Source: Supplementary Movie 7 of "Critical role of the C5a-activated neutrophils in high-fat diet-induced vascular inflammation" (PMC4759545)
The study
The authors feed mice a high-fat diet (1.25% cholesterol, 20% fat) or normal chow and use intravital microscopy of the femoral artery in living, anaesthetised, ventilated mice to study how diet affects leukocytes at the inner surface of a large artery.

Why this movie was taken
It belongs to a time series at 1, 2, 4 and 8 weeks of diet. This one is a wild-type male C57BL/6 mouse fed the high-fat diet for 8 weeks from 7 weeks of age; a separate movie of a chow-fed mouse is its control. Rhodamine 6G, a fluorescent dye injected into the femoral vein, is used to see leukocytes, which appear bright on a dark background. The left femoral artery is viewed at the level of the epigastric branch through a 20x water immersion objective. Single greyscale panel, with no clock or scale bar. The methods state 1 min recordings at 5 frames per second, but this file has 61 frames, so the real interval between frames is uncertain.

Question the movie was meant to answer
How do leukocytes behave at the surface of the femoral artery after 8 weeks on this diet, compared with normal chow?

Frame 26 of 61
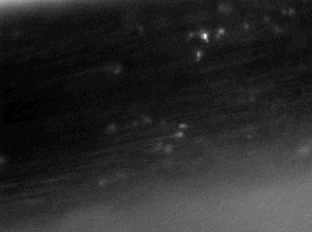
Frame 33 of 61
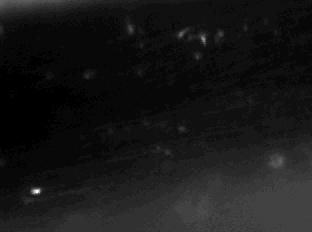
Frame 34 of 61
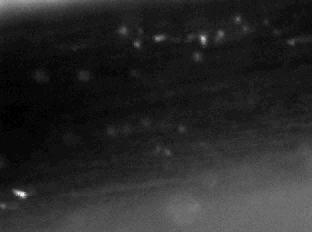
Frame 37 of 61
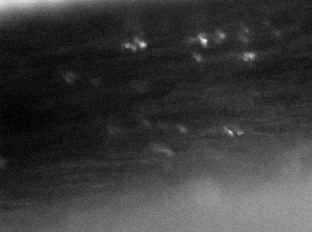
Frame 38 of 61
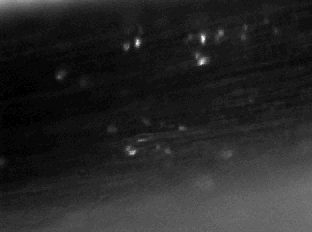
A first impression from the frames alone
A fast leukocyte is braked into a roller within about one exposure. In frame 30 a streak several cell diameters long ends downstream in a bright point. In frame 31 a bright double body lies at nearly the same place. By frames 33 to 35 it has moved downstream only about one to two diameters per frame. This gives a likely origin for the far-downstream roller that my notes could not match. In general, abrupt braking from near-free flow is how first tethering through selectin-type bonds should look. Here it happens with no earlier slow approach and no held cell at the spot, so direct capture by the wall is likelier than secondary capture. A further dim streak lies downstream of the point, so a second cell, or a brief pause in a cell that then left, is possible.

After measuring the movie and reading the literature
Fast white blood cell brakes into slow rolling
In one frame a fast white blood cell in the artery of a mouse on a high-fat diet leaves a light trail that stops at a bright point, and a bright cell rolls slowly on from there, so a braking event was probably recorded, though whether it was the cell's first contact with the wall is not known.

One braking event is real (n = 1). In frame 30 a narrow trail about 60 px long stops, at its downstream end, at a bright point at (72,185). The spot held nothing in frames 24-29 (peak z at most 2.4); in frames 30 and 31 it reads 18 and 60. A bright body then moves downstream at about 14 px per frame and is gone by frame 36. Head and roller coincide to 3 px.

What could not be tested comes next. No selectin was blocked, platelets and dim cells are invisible, and no in-focus record shows where the cell came from. So 'selectin-type first tethering by direct capture' is untested.

Brightness gives a rough clock. After correction for contrast stretching, the head holds about 14% and the trail about 35% of a roller's light per frame, uncertain about twofold. The cell therefore moved about ten times faster than it later rolled. The sum is only half an exposure, which counts against a complete single-cell account: the cell was unseen for the rest.

Moving bodies in four movies often appear as two linked spots, and the next frame usually begins where the last ended (apparent duty 0.68-0.79, biased upward). Consecutive 5 fps frames are therefore likelier than thinned ones. With the figure's bar the trail is roughly 0.5-1 mm/s, below what I would expect of midstream flow, so 'near-free flow' is not shown. Hopping also explains the double body, though a dim partner in frames 32-34 keeps a second cell possible. The other dim streak is 9 px off the line and is a different path.

How unusual is it? The automatic score passed 31 of 168 new bodies here against 6.6 by chance, and 14 of 91, 9 of 50, 11 of 56 and 15 of 62 in s6, s14, s11 and s17; the chow movie had 0 of only 2. But of ten top events viewed, seven are hops or re-catches of cells already on the wall; only three (this one and two in s11) lack a visible predecessor. A blurred body upstream in frame 29 cannot be excluded. First capture and re-catch are about equally likely.

Fig. 1 plots numbers of rolling and adherent cells, not capture. Capture followed by jerky rolling is established (PMC8230032; PMC8787128). What is left is one clean example in an artery on diet alone, and an untested hint that bodies stop at two fixed spots in this lane.

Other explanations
(1) A rolling or held cell let go upstream, skipped and was re-caught: about 45%, a sub-case of single-cell braking, not additive with it. FOR: 7 of 10 viewed events are of this type; s6 frames 3 and 5 show a held cell joined by a streak to its next stop; in this lane bodies go x=99 to 71 (frames 6-7) and 99 to 67 (frames 39-40); a blurred body at about (239,154) in frame 29 lies ~4 px from the extended streak line (157) in a crowded strip. AGAINST: no in-focus body upstream in this lane in frames 28-29, and no second head at the streak's upstream end.
(2) Coincidence of an unrelated free streak and a roller: about 10%. FOR: unrelated streaks are common; flux below a full exposure. AGAINST: roller absent before; head collinear and 3 px from the next position.
(3) Two cells arrived together: about 20%, compatible with braking. FOR: dim partner in frames 32-34. AGAINST: two-lobed images are usual for moving bodies.
(4) Display or frame-blending artefact: about 3%. Per-frame stretching changes brightness, not position; static cells stay single.
(5) Secondary capture on an unseen platelet or cell: cannot be tested; no probability given.

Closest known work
Nearest opened: PMC8230032 (passages), review of neutrophil tethers: neutrophils are captured, then roll, in vitro and in vivo, with forward jumps when tethers break (~2 um). Same: capture then jerky rolling. Differs: not this artery or diet; its jumps are far smaller than the ~60 px trail here.
PMC8787128 (passages), review of recruitment in atherosclerosis: tethering (capture) then rolling, selectins, secondary capture, more rolling neutrophils in ApoE-/- carotid on high-fat diet. Same process; no single-exposure capture in passages read.
PMC3098847 (passages): same style of femoral-artery rhodamine 6G preparation after fat transplantation; no capture event in the passage found.
PMC4928115 (abstract only): rolling mouse neutrophils in vitro, microjumps when tethers break.
Left as new: only one recorded example in a femoral artery of a wild-type mouse on diet alone. No new mechanism.

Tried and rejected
Elongated-object detector: 2 left-headed objects of 69 in the main movie (this event and frame 13), 0 of 121, 85, 3 and 7 in the others, although s6 visibly has streaks ending in heads; its negatives were not used. Looped file: frame 1 and 31 share a roller position, but high-pass correlation 0.43 matches adjacent frames (0.40, 0.42) and the other cells differ. Downstream dim streak as the same cell leaving: rejected, not collinear. File as every fifth frame without averaging: disfavoured by near-contiguous exposures, though that measure is biased upward. First static-cell peak list was swamped by zero-valued edges and discarded. In my first draft s17 frame 50 was listed as a repeat; a check shows a roller already present in frames 48-49, so it is a hop.

